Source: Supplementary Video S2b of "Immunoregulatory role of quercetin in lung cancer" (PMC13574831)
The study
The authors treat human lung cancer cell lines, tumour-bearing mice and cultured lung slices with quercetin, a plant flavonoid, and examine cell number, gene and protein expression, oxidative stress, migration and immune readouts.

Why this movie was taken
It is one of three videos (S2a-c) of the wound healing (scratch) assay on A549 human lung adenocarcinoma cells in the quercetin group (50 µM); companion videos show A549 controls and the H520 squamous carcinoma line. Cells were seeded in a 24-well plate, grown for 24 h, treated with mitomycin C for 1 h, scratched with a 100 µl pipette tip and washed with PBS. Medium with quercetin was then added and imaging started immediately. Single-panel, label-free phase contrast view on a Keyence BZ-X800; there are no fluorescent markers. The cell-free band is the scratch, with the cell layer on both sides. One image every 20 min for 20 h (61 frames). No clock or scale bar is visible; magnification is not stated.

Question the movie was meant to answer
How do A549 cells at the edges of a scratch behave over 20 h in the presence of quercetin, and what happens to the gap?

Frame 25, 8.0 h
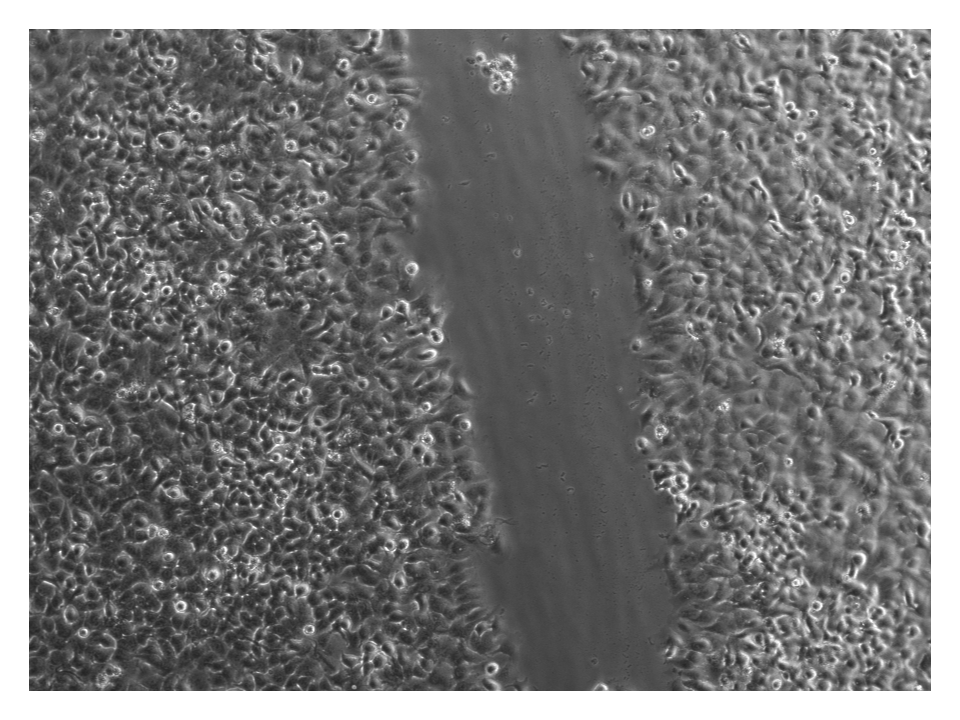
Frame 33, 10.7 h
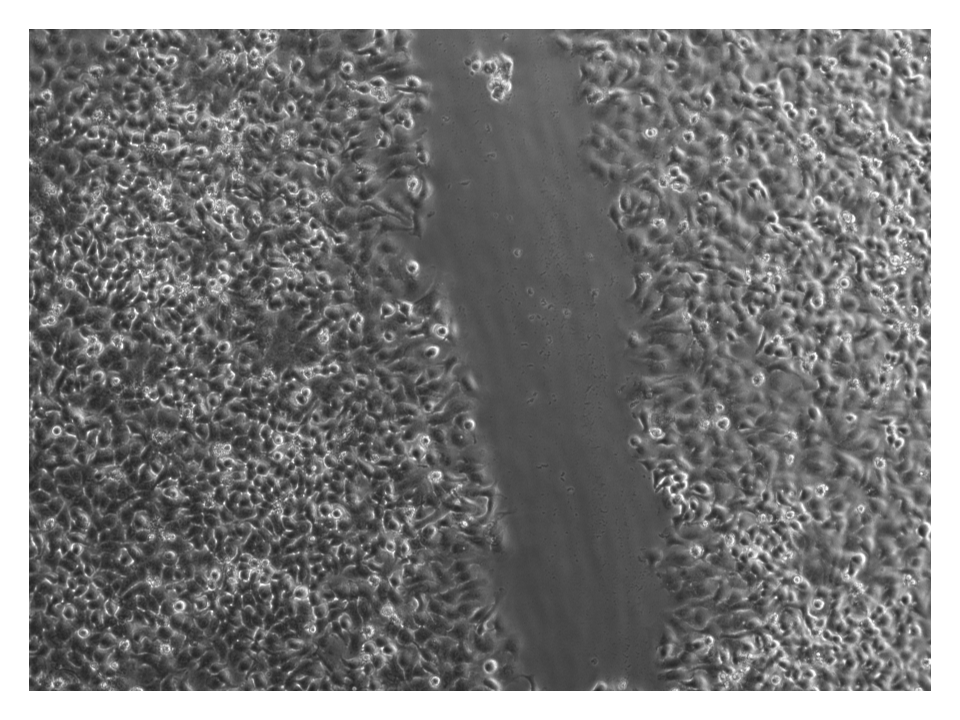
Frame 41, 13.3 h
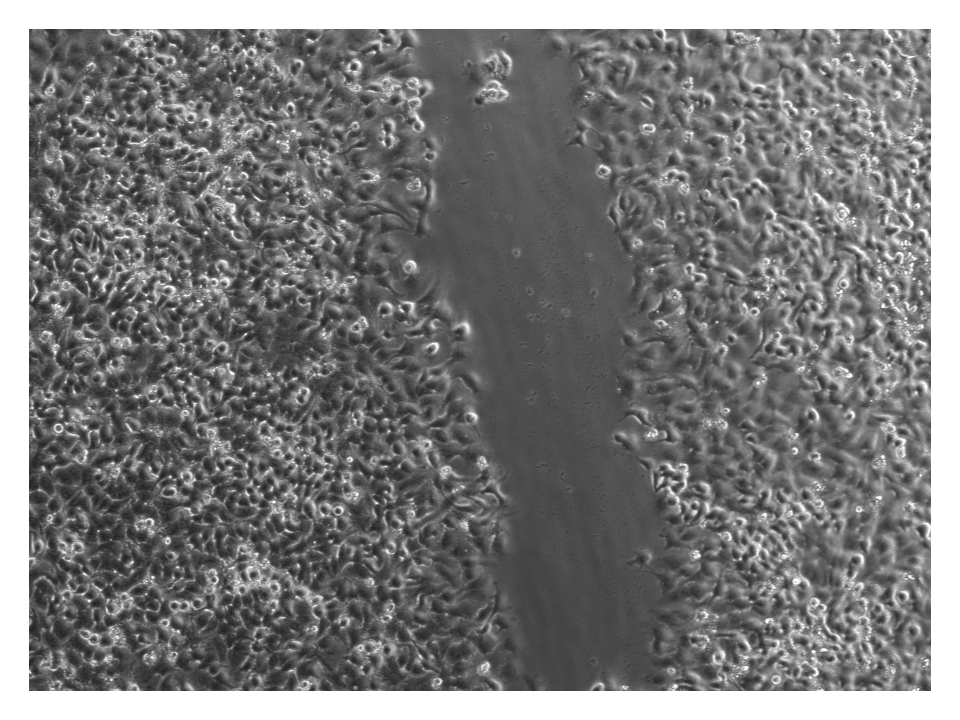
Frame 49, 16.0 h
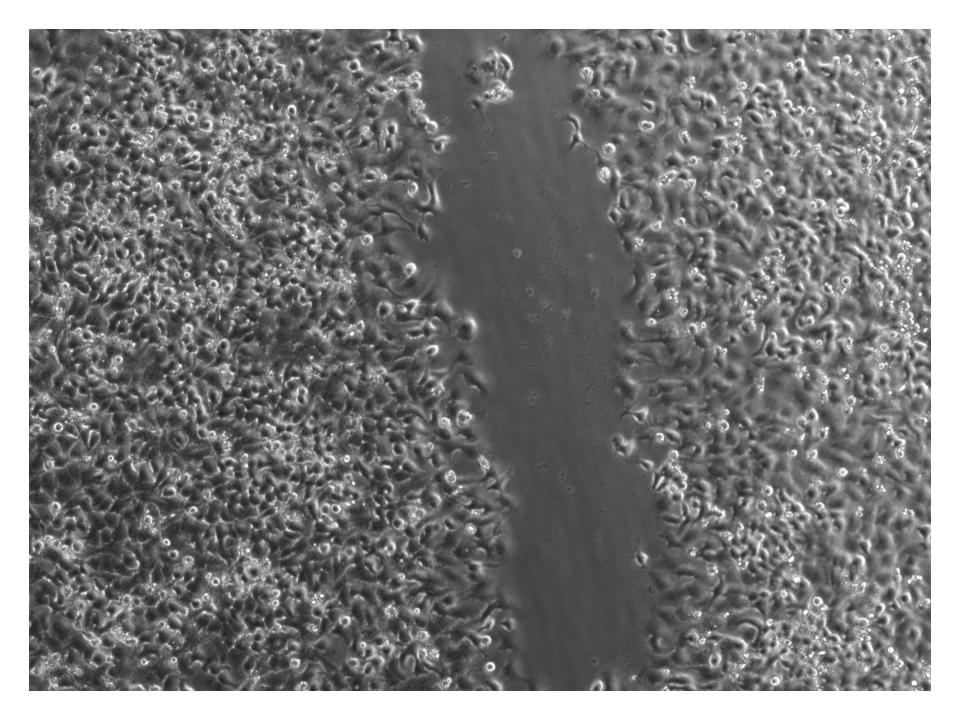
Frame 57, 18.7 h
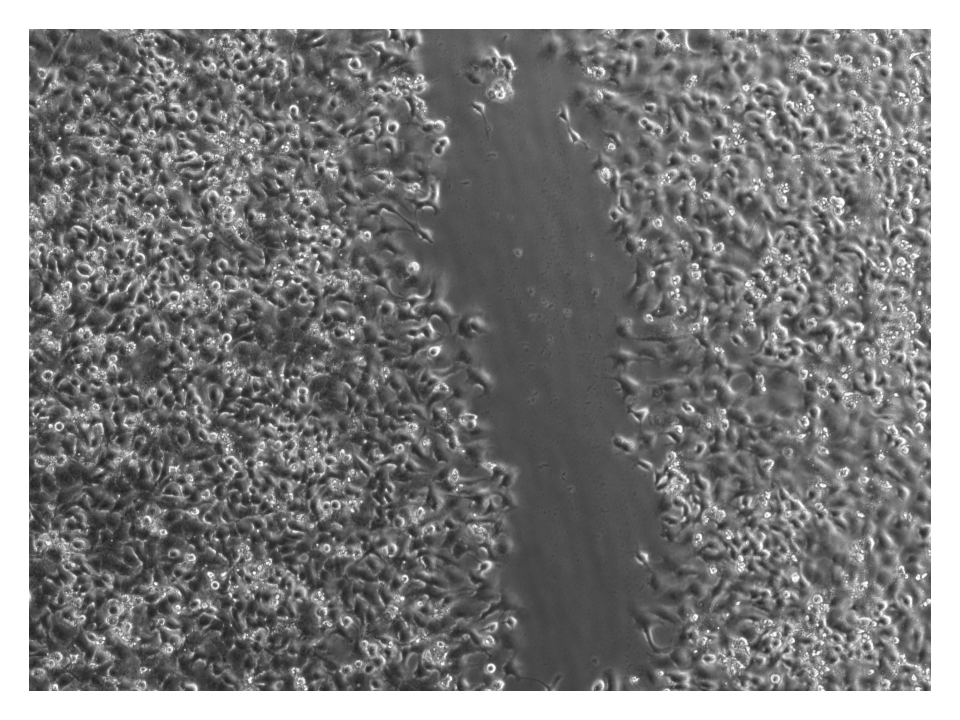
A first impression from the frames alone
A band of edge cells stays relatively free of the granular, beaded change that fills the crowded interior. From about 8 h, and strongly by 9-10 h, granular and beaded cells crowd the interior of the left sheet, while the rows next to the gap are mostly flat, smooth and elongated. The contrast is still visible at 15-20 h, although some granular cells reach the edge. This suggests (inference) that the change depends on local crowding or spread area as well as on a shared stress. Well-spread epithelial cells generally receive stronger integrin survival signals, and crowded ones can be extruded. The notes stress the spread of granularity toward the margin but not this remaining gradient. Cells piled at different heights in the dense zone, or debris settling there, could produce the same pattern.

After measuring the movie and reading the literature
Dying-looking cells are scarcer beside the scratch
In scratched lung-cancer cell sheets, cells that look as if they are breaking up were scarcer beside the gap than inside the sheet in 6 of 8 sheet halves near 20 h, including all 4 measured without quercetin.

No movie carries a death dye, omits mitomycin C or leaves the sheet unscratched, so what follows is a pattern, not a mechanism.

The reader is right about the left sheet of S2b. From about 8 h, clusters of small bright beads, like cells bubbling and breaking up, appear inside the sheet while cells beside the gap stay flat and elongated. Per rough local cell count, the interior exceeds the first 80 px 9.8-fold at 10 h, 6.8-fold at 14 h and 3.0-fold at 19 h. Pasted granules are recovered equally at edge and interior in this movie, and sharpness is flat, so focus is not the cause. The right sheet of the same movie shows no gradient at 10 or 14 h and a borderline one at 19 h.

The other movies change the meaning. In the four gradable A549 movies, 6 of 8 sheet halves show the late gradient clearly, including 4 of 4 in controls S1b and S1c. In quercetin replicate S2c one side shows it and the other does not. S1a and S2a could not be graded. Quercetin is therefore not needed. Mitomycin C, given in the assay protocol, is a plausible shared stress, but that is inference.

Why is the rim cleaner? Beaded cells follow local density in 8 of 8 sheet halves, even far from the wound, whereas distance adds information at fixed density in only 3. This supports the crowding idea as an association; the density count is crude, and tiles touching the gap were left out. Part of the rim is also newly covered ground: measured from the starting margin, the clean zone shrinks, most in S1b. That is not the whole story, because the first 30 px behind the starting margin remain poorer than the 90-130 px band in 8 of 8 sheet halves. True protection of spread edge cells, or loss of debris from the rim, could fill that remainder; neither was tested.

The paper measures gap area and, in what I read, does not mention beaded cells. Supplementary Fig. S8 shows them unmarked inside a sheet resembling S1b; main Fig. 5 could not be viewed. The nearest paper opened reports drug-resistant ovarian leader cells, and crowding-driven cell loss is known. What is left is a local map of a known kind of effect, with a practical caution: gap closure was measured in sheets, with and without quercetin, in which many cells look as if they are dying.

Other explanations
1. Survival protection of spread edge cells (integrin or leader-cell signalling): about 25%. For: deficit remains just behind the initial margin in 8 of 8 sheet halves. Against: no gradient in right S2b until 19 h; no distance effect at fixed density in 5 of 8. The deciding test (spread area and caspase per tracked cell) cannot be run here.
2. Dead cells or debris lying on top, or carried away from the rim: about 12%. For: some late clusters look loose and on top. Against, by eye only: clusters build locally over hours and the bare gap does not collect them. Not tracked.
3. Focus, shading or detector bias as the whole cause: about 5%. For: blurred start, shading, lower edge recovery in S1b. Against: equal recovery in S2b, flat sharpness.
4. Quercetin needed: rejected, since 4 of 4 control sheet halves show it. Whether quercetin changes amount or timing was not tested.

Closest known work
Nearest opened: PMC8408956 (passages). Ovarian cancer leader cells are almost exclusively cleaved-caspase-3 negative after cisplatin in a monolayer. Same: a subset spared by a DNA-damaging drug. Differs: leader cells defined by KRT14, no wound-distance map, another cell type.
PMC7312920 (passages): lung epithelial lines in crowded culture become apoptotic when CADM1 is lowered; TUNEL+ cells are rare in intact crowded controls, which speaks against crowding alone being enough. No wound, no drug.
PMC12571905 (abstract opening only): crowding makes live epithelial cells extrude and then die. PMC7619646 (abstract opening only): crowding-induced excess extrusion in airways. PMC13118558 (abstract opening only): quercetin sensitises retinoblastoma cells to mitomycin C; no spatial result.
Left as new: only the map of granular cells against distance from a scratch in mitomycin-treated A549, a local instance of density-linked loss.

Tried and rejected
Plain bright-spot counting picked up cell borders and shading; locally normalised clustering missed granules and marked smooth background; replaced by a Hessian blob-cluster detector. Detector threshold was set by eye, separately for S2b (0.075) and the other movies (0.05), so granule amounts must not be compared between movies. The first bootstrap run returned no output and is not used. Need for quercetin rejected by controls. Pure 'new ground' explanation rejected: a deficit remains behind the initial margin in 8 of 8 sheet halves. Searches of titles/abstracts found no direct report of death against distance from a scratch; this does not prove absence.

